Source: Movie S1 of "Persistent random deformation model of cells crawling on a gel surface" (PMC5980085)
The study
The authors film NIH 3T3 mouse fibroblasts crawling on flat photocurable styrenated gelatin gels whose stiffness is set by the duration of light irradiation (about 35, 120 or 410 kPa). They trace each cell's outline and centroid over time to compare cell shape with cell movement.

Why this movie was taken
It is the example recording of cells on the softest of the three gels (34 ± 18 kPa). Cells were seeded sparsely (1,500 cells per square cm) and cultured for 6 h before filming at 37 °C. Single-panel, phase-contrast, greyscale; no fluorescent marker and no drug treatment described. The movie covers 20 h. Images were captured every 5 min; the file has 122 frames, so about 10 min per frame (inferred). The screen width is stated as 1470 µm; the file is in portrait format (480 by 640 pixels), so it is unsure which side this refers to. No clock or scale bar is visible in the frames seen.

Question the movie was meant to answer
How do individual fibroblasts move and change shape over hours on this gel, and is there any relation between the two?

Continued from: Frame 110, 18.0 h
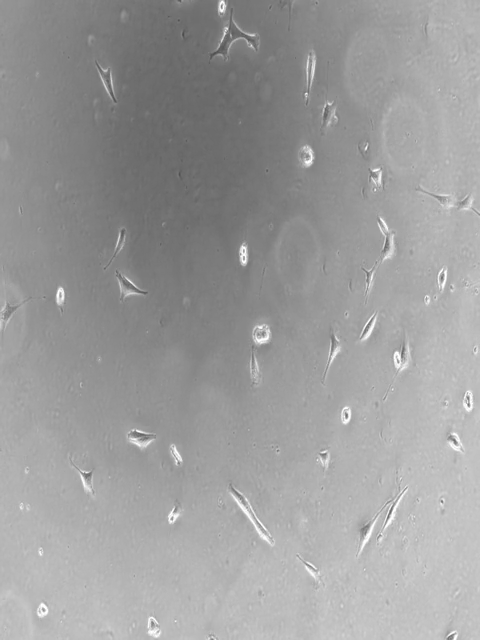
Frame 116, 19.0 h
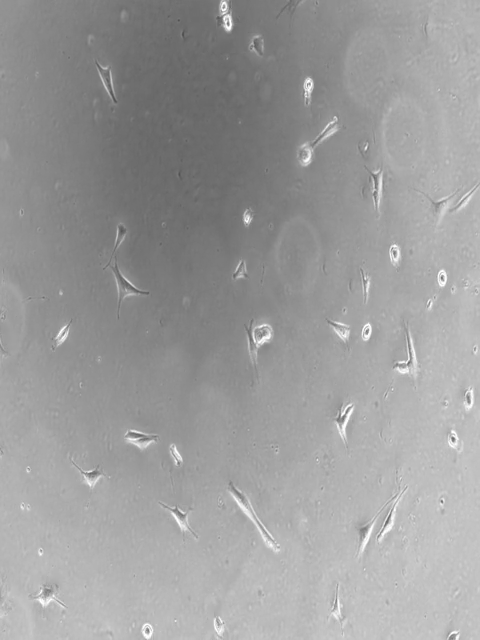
Cell division has its clearest sequence here: the central fibroblast that had become two-lobed stretches along its long axis from 18.3 h, narrows between its halves, and parts into two bodies by 18.8 h that move farther apart. Rounding, furrow-like narrowing, respreading and separation fit cytokinesis with daughters pulling apart; without chromosome imaging, it stays probable.

Elsewhere, release still redirects cells. The tailed spindle right of centre broadens its body, loses its lower tail by 18.7 h and reaches out on a new, nearly crosswise axis. The spindle beside it rounds within ten minutes by 19.0 h. The flat branched outline near the top resolves into a ball and a triangular body joined by a thread, then separates. The ball forms from the older spread cell, so the two bodies seen at 16.4 h now account for only one; they may have merged again, or one may be hidden.

The compact traveller briefly elongates, contracts by 18.7 h, and rebuilds obliquely farther down the field. The formerly static ball instead lengthens its arms with little body movement, so spreading alone is still not travel.

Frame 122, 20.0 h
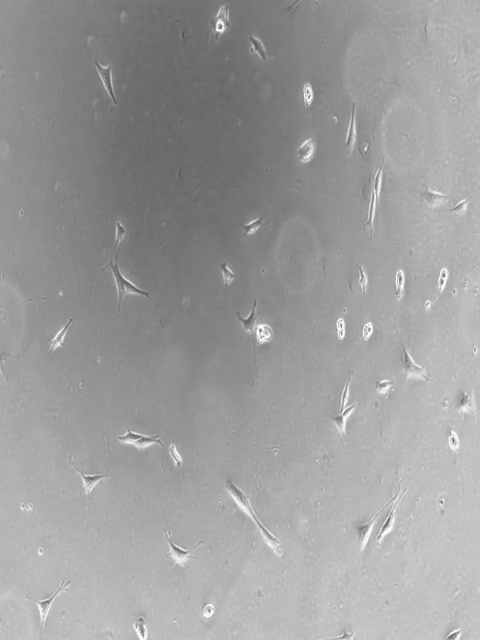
Rebuilding after release still turns fibroblasts in this last hour. The upper-centre spindle leaves its rounded neighbour by 19.2 h, recoils to a compact body, spreads as a triangle and is an upright spindle by 20.0 h, across its old axis. The tailed central cell draws its body upward, leaving a faint strand where its lower tail lay. The L-shaped right-hand outline resolves into two cells by 19.5 h, favouring overlap; one spreads broadly below a tail, while the compact one moves away.

Right of centre, the triangular cell balls up within ten minutes and becomes two-lobed by 19.7 h; the rounded cell beside it is two-lobed by 19.8 h. That timing fits mitotic rounding and early cytokinesis, but separation is not seen, and similar lobes have ended both in two cells and in one outline. Another rounded cell nearby stays two-lobed from 19.2 h.

The left-hand joined spindles remain anchored. Across the movie, then, shape and movement seem linked through protrusion, rear release and re-polarization. Roughly traced outlines agree: hourly displacement rises with how much a cell changes shape, and hardly depends on how elongated it is.

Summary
Fibroblasts on this gel moved by protruding, anchoring, pulling and letting go. Actin-driven protrusion and myosin contraction working against integrin adhesions are known from other work; phase contrast shows only their results. In the first hour cells mostly reshaped in place, and several had travelled by 3.8 h. In the clearest slow advance, one body moved toward its broad end, its tail thinned from 12.1 to 12.4 h, and the tail was gone by 12.6 h. The far-left cell's thread likewise held until about 14.4 h.

Other stretched cells recoiled within 10–20 minutes (8.1–8.3 h, 14.5 h), sometimes toward their former tail, as by 10.7 h. Contracted cells often re-extended on a new axis (11.1–11.4 h, 13.2 h), while a surviving anchor could preserve the old one. Much rounding was reversible, but four rounded cells became two-lobed and later parted, probably dividing (by 2.6, 10.4, 17.7 and 18.8 h). Contacts formed and broke repeatedly, so movement was not always independent of neighbours.

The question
The movie answers this fairly well for one gel. Movement is intermittent: the median net displacement is about 10 µm in an hour, and a tenth of hourly displacements exceed about 48 µm. It goes with changing shape rather than with being long. In 76 roughly traced outlines, hourly displacement correlates with shape change (rank correlation 0.70, 95% interval 0.58 to 0.78) but hardly with mean elongation (0.08, −0.03 to 0.19). Reshaping shifts a centroid by itself, yet shape change in one hour also relates to displacement in the next (0.62). Single cells agree: a tail lengthens as the body advances, then shortens at rear release (12.1–12.6 h, 14.7–14.9 h). The upper-left spindle stayed within about 50 µm of its start for 20 h, even though it rounded near 12.6 h and re-extended, whereas a mostly compact cell moved about 460 µm between 13.1 and 20.0 h. Touching cells and halos blur the outlines, and one gel cannot show a stiffness effect.

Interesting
1. Several cells left strands or fragments where tails had been (3.8, 13.6, 14.9 h). Tail adhesions may outlast the stretched membrane; retraction fibres left by other migrating cells also break off (PMC5674152). I am fairly sure of the remnants, less sure of tearing. Image labelled membrane and paxillin at higher magnification, then lower contractility with blebbistatin and count remnants.

2. Some cells hardly travelled in 20 h, including the upper-left spindle and a small compact cell at lower left, while others crossed several body lengths. This could reflect lasting cell differences, local gel variation or poor health. I am confident of the contrast, not its cause. Map gel stiffness and bound fibronectin beneath tracked cells, with a viability dye.

3. Probable daughters often separated late, nearly two hours after lobing in three cases, while the central doublet became one round body by 4.6 h. Weak adhesion may delay separation or let it fail: human dermal fibroblasts fail late cytokinesis on 1.6 kPa gels but finish on 34 kPa (PMC4571092), so failure here would be unexpected. I am fairly sure of the sequences, unsure whether bodies fused or overlapped. Film histone and membrane markers on all three gels and score binucleate cells.

